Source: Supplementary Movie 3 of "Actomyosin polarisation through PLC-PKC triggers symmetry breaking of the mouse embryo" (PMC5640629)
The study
The authors ask how cells of the early mouse embryo first acquire apicobasal polarity around the 8-cell stage, and test the role of phospholipase C (PLC) and protein kinase C signalling with inhibitors and injected mRNAs.

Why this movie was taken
It is the control for embryos injected with mRNA for a dominant-negative PLC construct (the Ruby-tagged PH domain of PLCδ1). Here a cultured mouse embryo was injected at the 2-cell stage, in both blastomeres, with mRNA for the red fluorescent protein Ruby alone. Left, labelled "Ruby": the red channel, showing Ruby protein, as a maximum projection; Ruby here is not fused to the PLC domain. Right: a greyscale view of the same embryo, apparently transmitted light (the paper does not describe this panel). Filming starts at the 4- to 8-cell stage, at 20 min per frame; the 74 frames would cover about 24 h if each is one time point. No clock is printed. Scale bar 15 µm.

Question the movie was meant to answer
How do the number, shape and arrangement of the cells change over time in a control embryo expressing Ruby alone?

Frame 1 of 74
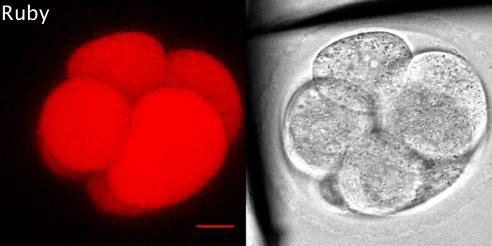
A mouse embryo at this stage is a small cluster of blastomeres, enclosed by the zona pellucida, that divides without growing, so each cleavage yields smaller cells. In mouse embryos generally, early 8-cell blastomeres are round and loosely attached. Later in that stage, E-cadherin contacts and cortical actomyosin flatten them together (compaction), and each acquires an outward-facing apical domain with actin and Par proteins. That polarity later helps separate outer trophectoderm from inner cell mass. The study asks whether PLC, which cleaves the membrane lipid PIP2 and can thereby activate PKC, starts this process. Free Ruby lacks the PIP2-binding PH domain, so this embryo controls for injection, fluorescent protein and imaging; Ruby fills cells but does not report polarity.

The embryo is now uncompacted. Its blastomeres bulge outward as separate domes, with deep clefts where neighbours meet, so adhesion has not yet flattened the contacts. Every blastomere that can be made out carries Ruby, as expected after injecting both 2-cell blastomeres; brightness differences may partly reflect overlap in the projection. About five or six cells can be distinguished, but overlap prevents a firm count. The large, elongated Ruby profile could be two overlapping cells or one nearing division, consistent with the 4- to 8-cell transition.

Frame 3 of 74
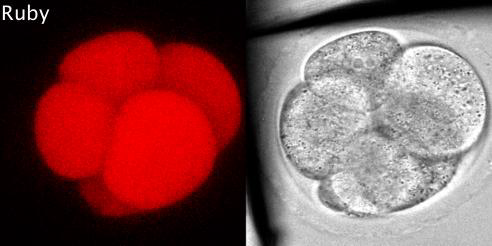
The blastomeres are still loosely held and have shifted against one another over about 40 minutes, with no completed cleavage that I can see. The large Ruby-filled profile has lost the indentation along its side and become a single broad dome. Two overlapping cells sliding into line could produce this, as could one cell rounding up before mitosis. No furrow has appeared, so the earlier elongation was not a division under way.

The neighbouring cells have also changed outline a little, which probably combines a slight roll of the whole embryo inside the zona with cell deformation; the transmitted-light focal plane seems to have moved too. One blastomere shows small round bodies in its clear centre, probably nucleoli, which would place it in interphase.

Clefts still separate the domed outer surfaces, so there is no sign of compaction yet. Ruby remains in all visible cells, and its slight dimming in the large profile may simply reflect less overlap.

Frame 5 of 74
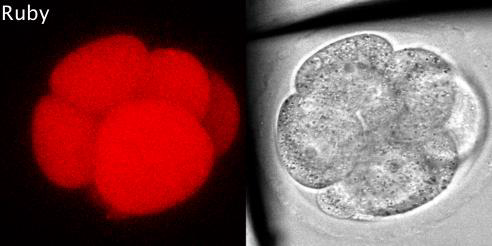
The embryo has probably completed one cleavage, as expected during the 4- to 8-cell transition. The broad blastomere at one edge was still a single smooth dome 20 minutes earlier. Two profiles now occupy its place: a smaller rounded cell and a dimmer one partly behind it. Before this, the cell was large and rounded with no obvious nucleus, which suits mitosis; an actomyosin ring would then have pinched it in two between time points. No furrow was caught, so a roll exposing a hidden neighbour remains possible, especially since other cells shifted too. Free Ruby should be shared between daughters, so the dimmer cell's lower signal more likely reflects depth than unequal inheritance.

A nucleus-like body with a nucleolus is now in focus in the region of the large Ruby dome. If it belongs to that cell, the cell is in interphase, weakening my earlier suggestion of pre-mitotic rounding. Clefts persist, so the embryo remains uncompacted.

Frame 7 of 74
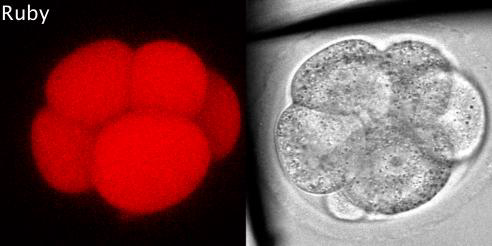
No further cleavage is visible over these 40 minutes. The blastomeres are settling against one another while still loosely attached. The proposed daughter and the dimmer cell behind it remain distinct, which shows they are separate cells but cannot show that they are sisters. As more of the dimmer cell is exposed and comes into focus, its Ruby signal rises slightly, supporting depth and overlap as the reason it looked faint.

The brighter proposed daughter is broader, and a narrow seam now separates it from its formerly elongated neighbour. Rolling of the embryo and post-mitotic relaxation could both contribute. The largest blastomere keeps a nucleus with a nucleolus throughout, so it is probably in interphase and its more oval outline need not mean division.

A small body beside the blastomeres, with little or no Ruby, is probably a polar body, formed before injection, though a deep cell's edge is possible. Notches remain between domes, so compaction has not begun.

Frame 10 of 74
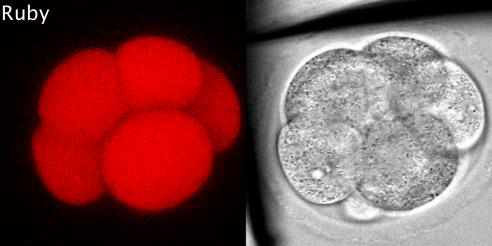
The largest blastomere may be preparing to divide, though no cell has cleaved in this hour. Its nucleus and nucleolus fade over the first 20 to 40 minutes and are then lost from view, as nuclear envelope breakdown would produce. Its outline stays oval, with at most a slight and passing rounding, so cell shape adds little evidence of mitotic stiffening of the cortical actomyosin. The cell could also have turned, moving its nucleus out of the focal plane. Free Ruby in a projection cannot decide this; a furrow in the next frames would support mitosis.

The blastomeres keep sliding gradually against one another, and the probable polar body shifts with them, which suggests a slow roll as well as deformation. The five clear Ruby profiles persist, with hidden cells still possible. A bright refractile body, probably a vacuole, has come into view in one blastomere and remains there without obvious effect.

Some outer notches look shallower, but the domes remain distinct, so I read this as changing packing and view rather than compaction.

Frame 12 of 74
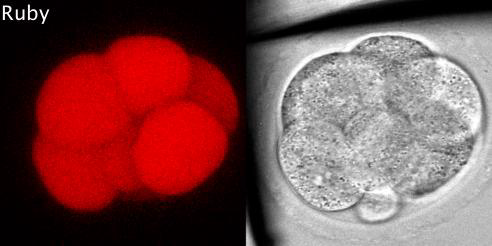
The largest blastomere has probably divided, which supports the earlier suggestion that it was in mitosis. It first lengthened slightly along a tilted axis, to about 1.2 times as long as wide, which would fit a spindle elongating in anaphase but is a small change. Twenty minutes later a smaller, bright Ruby dome, about 33 µm across against 38 µm for the earlier cell, sits at one side of its former territory, with a dimmer Ruby-containing region beside it. That drop in size is roughly what a cleavage without growth should give. In transmitted light, a new rounded boundary appears in the middle of the embryo at the same time, probably the deeper daughter or its contact with a neighbour. Cytokinesis would have fallen between time points, and no furrow was caught. A sharp roll exposing a hidden cell could also contribute, since the neighbours moved too.

At least six cells now seem likely, so cleavage is asynchronous, as is usual at this stage. The probable polar body is more exposed, with a closed round outline and little Ruby, which strengthens that identification. Notches between the outer domes persist, so compaction has not begun.

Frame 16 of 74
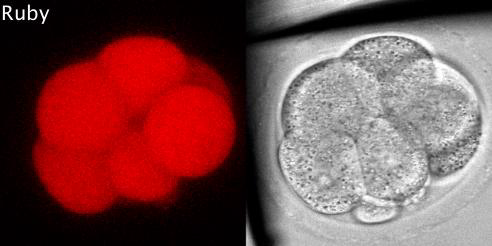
The two cells thought to come from the last division are repacking as separate blastomeres, and no new cleavage is visible over these 80 minutes. The bright dome slides outward and becomes nearly circular, mostly in the first 40 minutes. The dimmer cell beside it emerges as a distinct Ruby-filled dome. Their persistence as two bodies fits the proposed division but does not prove they are sisters. If the round cell is a new daughter, its shape more likely reflects cortical tension at a weakly attached surface than another mitosis, because the 8-cell cycle usually lasts many hours.

The emerging cell now meets its neighbour along a long, fairly straight contact, perhaps an early gain in adhesion, although focus has also sharpened. It seems to press on the polar body, which flattens from round to a narrow oval. Small vesicles beside it may be polar-body fragments.

At least six blastomeres remain likely. Deep outer notches and a central gap show that the embryo has not compacted.

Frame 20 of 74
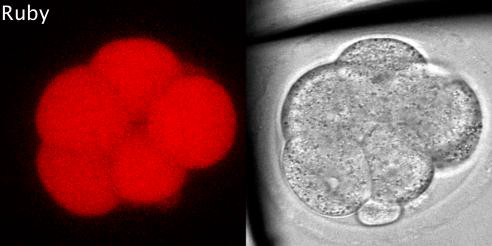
The blastomeres continue to repack without cleaving. The rounded cell thought to be a new daughter slides toward the domed cell next to it, and the faint deep cell between them is gradually covered until only a thin rim remains. This steady change over 80 minutes fits a slow roll or local rearrangement of weakly attached cells, not loss of the deep cell. Five bright Ruby domes plus this one make six the minimum.

The rounded cell has now stayed nearly circular for well over an hour without a furrow. That strengthens the view that cortical tension at a weakly attached surface, rather than another mitosis, rounds it.

The neighbouring cell beside the polar body becomes broader and rounder, while its long contact with the cell next to it persists. The polar body becomes fuller again, so its earlier flattening may have been partly a change of angle or focus rather than compression. The central gap narrows only slightly and the outer notches remain, so stable local contacts have not yet become compaction.

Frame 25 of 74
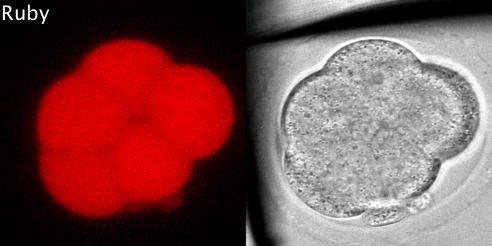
The blastomeres are probably beginning to adhere more extensively, a possible first step toward compaction. Over about 100 minutes, the notch between the two neighbouring cells opposite the rounded daughter becomes very shallow, and the rounded cell broadens against the domed cell beside it, losing its near-circular outline. E-cadherin contacts and reduced cortical tension along them could let neighbours spread over each other, but Ruby reports neither. The change is gradual and uneven. The rounded cell still bulges between clear notches and the central gap persists, though fainter, so the embryo is not compacted.

Internal borders and the vacuole also fade from view, which focus alone could explain. The deep cell's rim is covered early on, consistent with continued rolling or repacking. No division is visible, and six cells remain the minimum.

The polar body flattens again. The vesicles beside it coincide with faint Ruby, so they may instead be blastomere fragments, although signal from a deep cell's edge is possible.

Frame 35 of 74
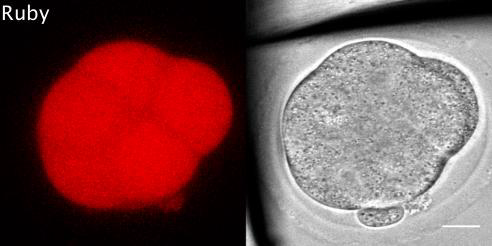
The embryo is now compacting: over about 200 minutes its separate domes flatten together into a nearly continuous outer surface, which confirms the adhesion suspected earlier. The notch between the two cells opposite the rounded daughter is gone within the first hour, then the one beside the neighbouring dome gradually smooths. The rounded daughter lags, but its two notches also lose about half their depth, from roughly 3 to 3.5 µm down to about 1.5 µm, and it keeps only a low bulge. The central gap also narrows and fades in the Ruby projection, so cells are closing inward as well as along their outer edges.

In other work on mouse embryos, compaction is driven mainly by rising actomyosin tension at the outer surface, with E-cadherin keeping tension low at contacts. Ruby shows only the shape change, not this machinery or polarity.

Nuclei with nucleoli appear in at least two cells, so those cells flatten in interphase, and no furrow or new division is seen in the others. The polar body stays outside as a distinct oval, apparently not joining the compacting cells.

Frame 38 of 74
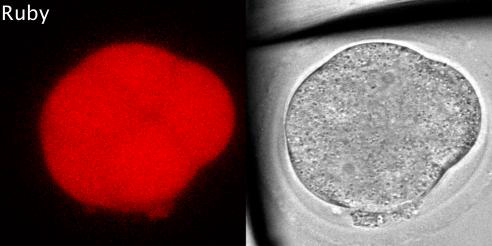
Compaction continues, now mainly at the lagging daughter, which spreads further against its neighbours over this hour. Its low bulge merges more smoothly with the adjoining cells: both flanking notches become shallower, and the Ruby-poor seam along its contact nearly disappears. Neighbours drawn closely together would overlap more in the projection, so the seam's fading does not mean that cells have fused. A faint central gap remains, so inward closure is incomplete. Nuclei with nucleoli stay visible in two cells and no furrow appears, again placing this reshaping in interphase for those cells.

The polar body probably breaks down. It keeps a smooth oval outline for the first 20 minutes, then within one interval becomes a ragged, granular mass and stays so. Membrane rupture or fragmentation fits this abrupt change, and polar bodies commonly degenerate, though the movie does not show the cause. The faint Ruby patch beside it was already there over the neighbouring vesicles and only shifts with them, so the breakdown releases no obvious Ruby; that fits a body formed before the injection, and the Ruby-containing vesicles may be blastomere fragments. The compacting cells show no visible response.

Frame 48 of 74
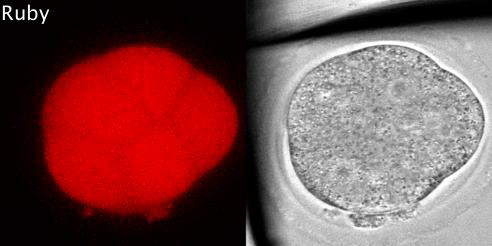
The embryo holds its compacted form over about 200 minutes, while the lagging daughter keeps spreading against its neighbours. The deeper notch beside it becomes a gentle slope; the opposite one stays shallow and fluctuates. Persistent contact tension and adhesion probably hold the cells flattened, though a slight dip appearing late between two cells on the far side shows the surface is not perfectly smooth.

Thin Ruby-poor seams now radiate from the former central gap, outlining wedge-shaped cells. They come and go with slight changes in view, but their return supports the earlier reading that the cells remain separate. They do not allow a firm count.

Two nuclei with nucleoli persist, and a third comes into focus in the lagging daughter from about midway. With no furrow, this suggests a long 8-cell-stage interphase. In other mouse embryos, apical domains form around this time, but free Ruby cannot show them. The polar-body debris stays outside.

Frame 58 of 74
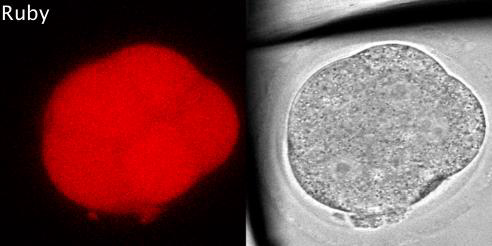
The embryo stays compacted over these 200 minutes, but its outer surface loosens slightly. The dip on the far side from the lagging daughter becomes a steadier concavity. The daughter's notches stop smoothing: one sharpens a little, and a dark crease develops at the other. These cells may be bulging modestly as tension at their outer surfaces or contacts shifts, although a slow roll could also bring deeper clefts into profile. This is far from the separate domes seen before compaction, so adhesion evidently persists.

All three visible nuclei keep their nucleoli with only fluctuations in focus, and no furrow appears, so those cells remain in interphase. It is now about 15 hours since the last probable cleavage. In other mouse embryos, 8-cell blastomeres round up somewhat as they enter mitosis, but intact nuclei argue against mitosis as the cause here.

The Ruby-poor seams and central gap grow fainter, probably through overlap or closer packing. The polar-body debris remains outside.

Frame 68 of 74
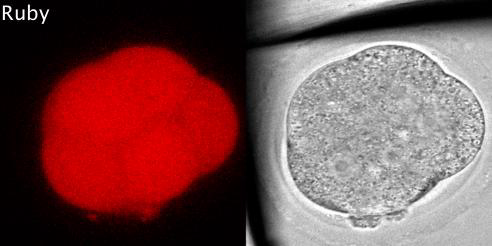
The embryo remains compacted, but the lagging daughter rounds out a little more against its neighbours over these 200 minutes. Both notches beside it deepen: the one on the side away from the adjoining dome grows most, from about 0.9 to 1.4 µm, and the one next to the dome only slightly, mainly in the second half. Stronger cortical tension in that cell, or slightly weaker contact spreading, could cause this. The shallow dip on the far side barely changes, so adhesion is evidently not failing generally.

The daughter's nucleus, with its nucleoli, is clear midway and then fades to a pale, indistinct zone, and the nucleus in the adjoining dome fades too. The fading could signal approaching mitosis, since cells round up as the nuclear envelope breaks down, but earlier fluctuations in focus make this only a possibility. A third cell keeps an intact nucleus and nucleolus, and a fourth probable nucleus comes into view near the polar-body debris, so at least part of the embryo is still in interphase. No furrow appears nearly 19 hours after the last probable cleavage. That is a long 8-cell interphase: in the study's DMSO-treated control, the first 8-cell blastomere divided roughly 13 to 17 hours after the 4- to 8-cell cleavages, though others there followed hours later.

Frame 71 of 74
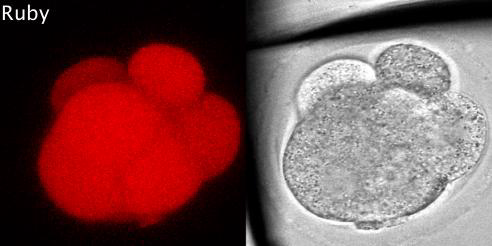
The embryo is probably starting its 8- to 16-cell divisions. The dome beside the lagging daughter bulges progressively over the first 40 minutes, with notches deepening on both sides. In the next 20 minutes a smaller, rounded cell takes its place and a dimmer one emerges alongside. Mitotic rounding followed by cytokinesis fits this sequence, and the earlier loss of this dome's nucleus was then probably envelope breakdown. No furrow was caught, and the dimmer, deeper cell might instead be a displaced neighbour or the product of another division, so their sisterhood is unproven.

Deep clefts reopen around these cells while the opposite side stays smooth, indicating local loosening rather than general adhesion failure. In other mouse embryos filmed at this transition, mitotic blastomeres round up and bulge out of the compacted embryo (PMC2781390), and cells in the study's DMSO control do the same. Outer and inner daughters can inherit different amounts of apical domain, which Ruby cannot show.

The third cell keeps its nucleus for 40 minutes, then its nucleolus fades, through mitotic entry or a shift in focus. The probable fourth nucleus near the polar-body debris stays visible, so that cell is still in interphase.

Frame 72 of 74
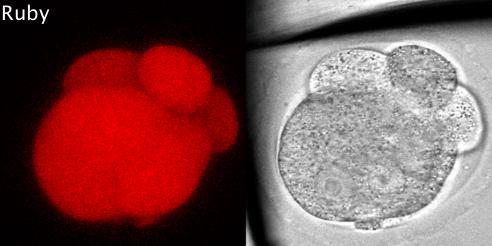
A second blastomere has probably divided, so the 8- to 16-cell cleavages seem to be spreading through the embryo asynchronously. The dome on the other side of the bright rounded cell, probably the lagging daughter, was broad 20 minutes ago. Now only a smaller, dimmer dome projects there, and the adjoining main mass has a fuller, rounder edge, where the sister could lie. That cell's earlier rounding and fading nucleus fit mitosis, but no furrow was caught. The bright cell and its dim neighbour have also shifted, so a roll tucking the dome partly behind the mass remains possible.

The bright cell becomes more oval and the dim one is better exposed, as if recent daughters are settling together, though clefts still separate them.

Two nuclei with nucleoli are now visible in the main mass, one very clear. At least part of it is therefore in interphase, making a focus shift the likelier reason the third cell's nucleolus faded. The main mass stays smooth, so adhesion persists there.

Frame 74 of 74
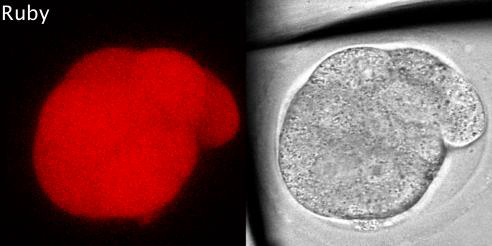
The embryo is recompacting after its latest divisions. Over 40 minutes the probable new daughters flatten back onto the main mass, fastest in the first 20. The bright rounded cell loses its separate oval outline, and the dim cell that emerged alongside it flattens too, so the notches flanking this cell become shallow. This rapid respreading fits mitotic cells lowering cortical tension at contacts whose adhesion was retained, and supports mitotic rounding as the cause of the earlier loosening. The small dome on the other side, the visible remnant of the lagging daughter, lags again: its contact with the bright cell smooths, but a deep cleft, about 8 µm, still separates its far side from the mass.

Small round bodies, possibly re-forming nuclei, appear in the dim cell and the dome by the end, as expected after division. The clearest nucleus in the main mass fades while the other's nucleolus persists; a focus shift could explain this.

Thus this control goes from at least five loose blastomeres through compaction into probable 8- to 16-cell divisions. Overlap prevents a final count, and free Ruby cannot confirm polarity.

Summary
The early mouse embryo divides without growing, while cortical actomyosin and E-cadherin adhesion set how tightly its cells pack. Free Ruby fills the cells and reports their shape, not this machinery or polarity. At 0 h the blastomeres are separate domes with deep clefts. Two probable cleavages follow by about 1 h 20 min and 3 h 40 min, and the cells then repack while weakly attached. Contacts begin to spread by about 8 h, and by 11 h 20 min most domes have flattened into a nearly continuous surface; one lagging cell keeps spreading until about 15 h 40 min. Nuclei with nucleoli place at least some of these cells in interphase during the reshaping, and no furrow is seen in the rest. The surface loosens slightly by 19 h, and the lagging cell's notches deepen further by 22 h 20 min. From about 22 h 40 min one dome rounds up, and probable divisions follow at 23 h 20 min and 23 h 40 min. By 24 h 20 min most of the probable daughters have respread onto the still-adherent mass, though the small dome left by the lagging cell remains separated on one side by a deep cleft.

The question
Partly. Shape and arrangement are answered clearly: the Ruby-only embryo goes from loose, rounded blastomeres (frames 1 and 10), through early contact spreading (25), to a compacted mass (35–58). It then shows local rounding and respreading (71–74). Ruby expression, injection and imaging therefore did not prevent compaction in this embryo, and the study's DMSO-treated control follows the same sequence. Number is answered poorly. At least five cells, then at least six, can be distinguished, and probable divisions appear at frames 5, 12, 71 and 72, but no furrow was caught and overlap prevents a count, so an 8- or 16-cell stage is never confirmed. Polarity is not tested, and one embryo cannot show what is typical.

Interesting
Compaction is uneven: one cell, probably a late-dividing daughter, flattens hours after its neighbours. Its age since division or its cortical tension could set the delay. I am fairly sure of the lag, but not of its cause or the cell's lineage. Nuclear and membrane reporters would allow tracking, and micropipette aspiration could measure tension.

Rounding near the end is local and reverses mostly within about 40 minutes, while the opposite side stays smooth. Retained adhesion may let dividing cells rejoin quickly. Mitotic blastomeres are known to bulge out of the compacted embryo at this transition (PMC2781390), so I am fairly confident of the rounding, less so of the adhesion explanation, and rolling could contribute. Imaging labelled E-cadherin, myosin and chromatin every few minutes would test it.

The probable polar body changes from a smooth oval to granular debris within one interval, near 12 h, soon after the main flattening. This could be programmed death, mechanical damage or phototoxicity. The breakdown is likely; a link to compaction is a guess. Annexin V and caspase reporters, with unilluminated and compaction-blocked embryos, could separate these.

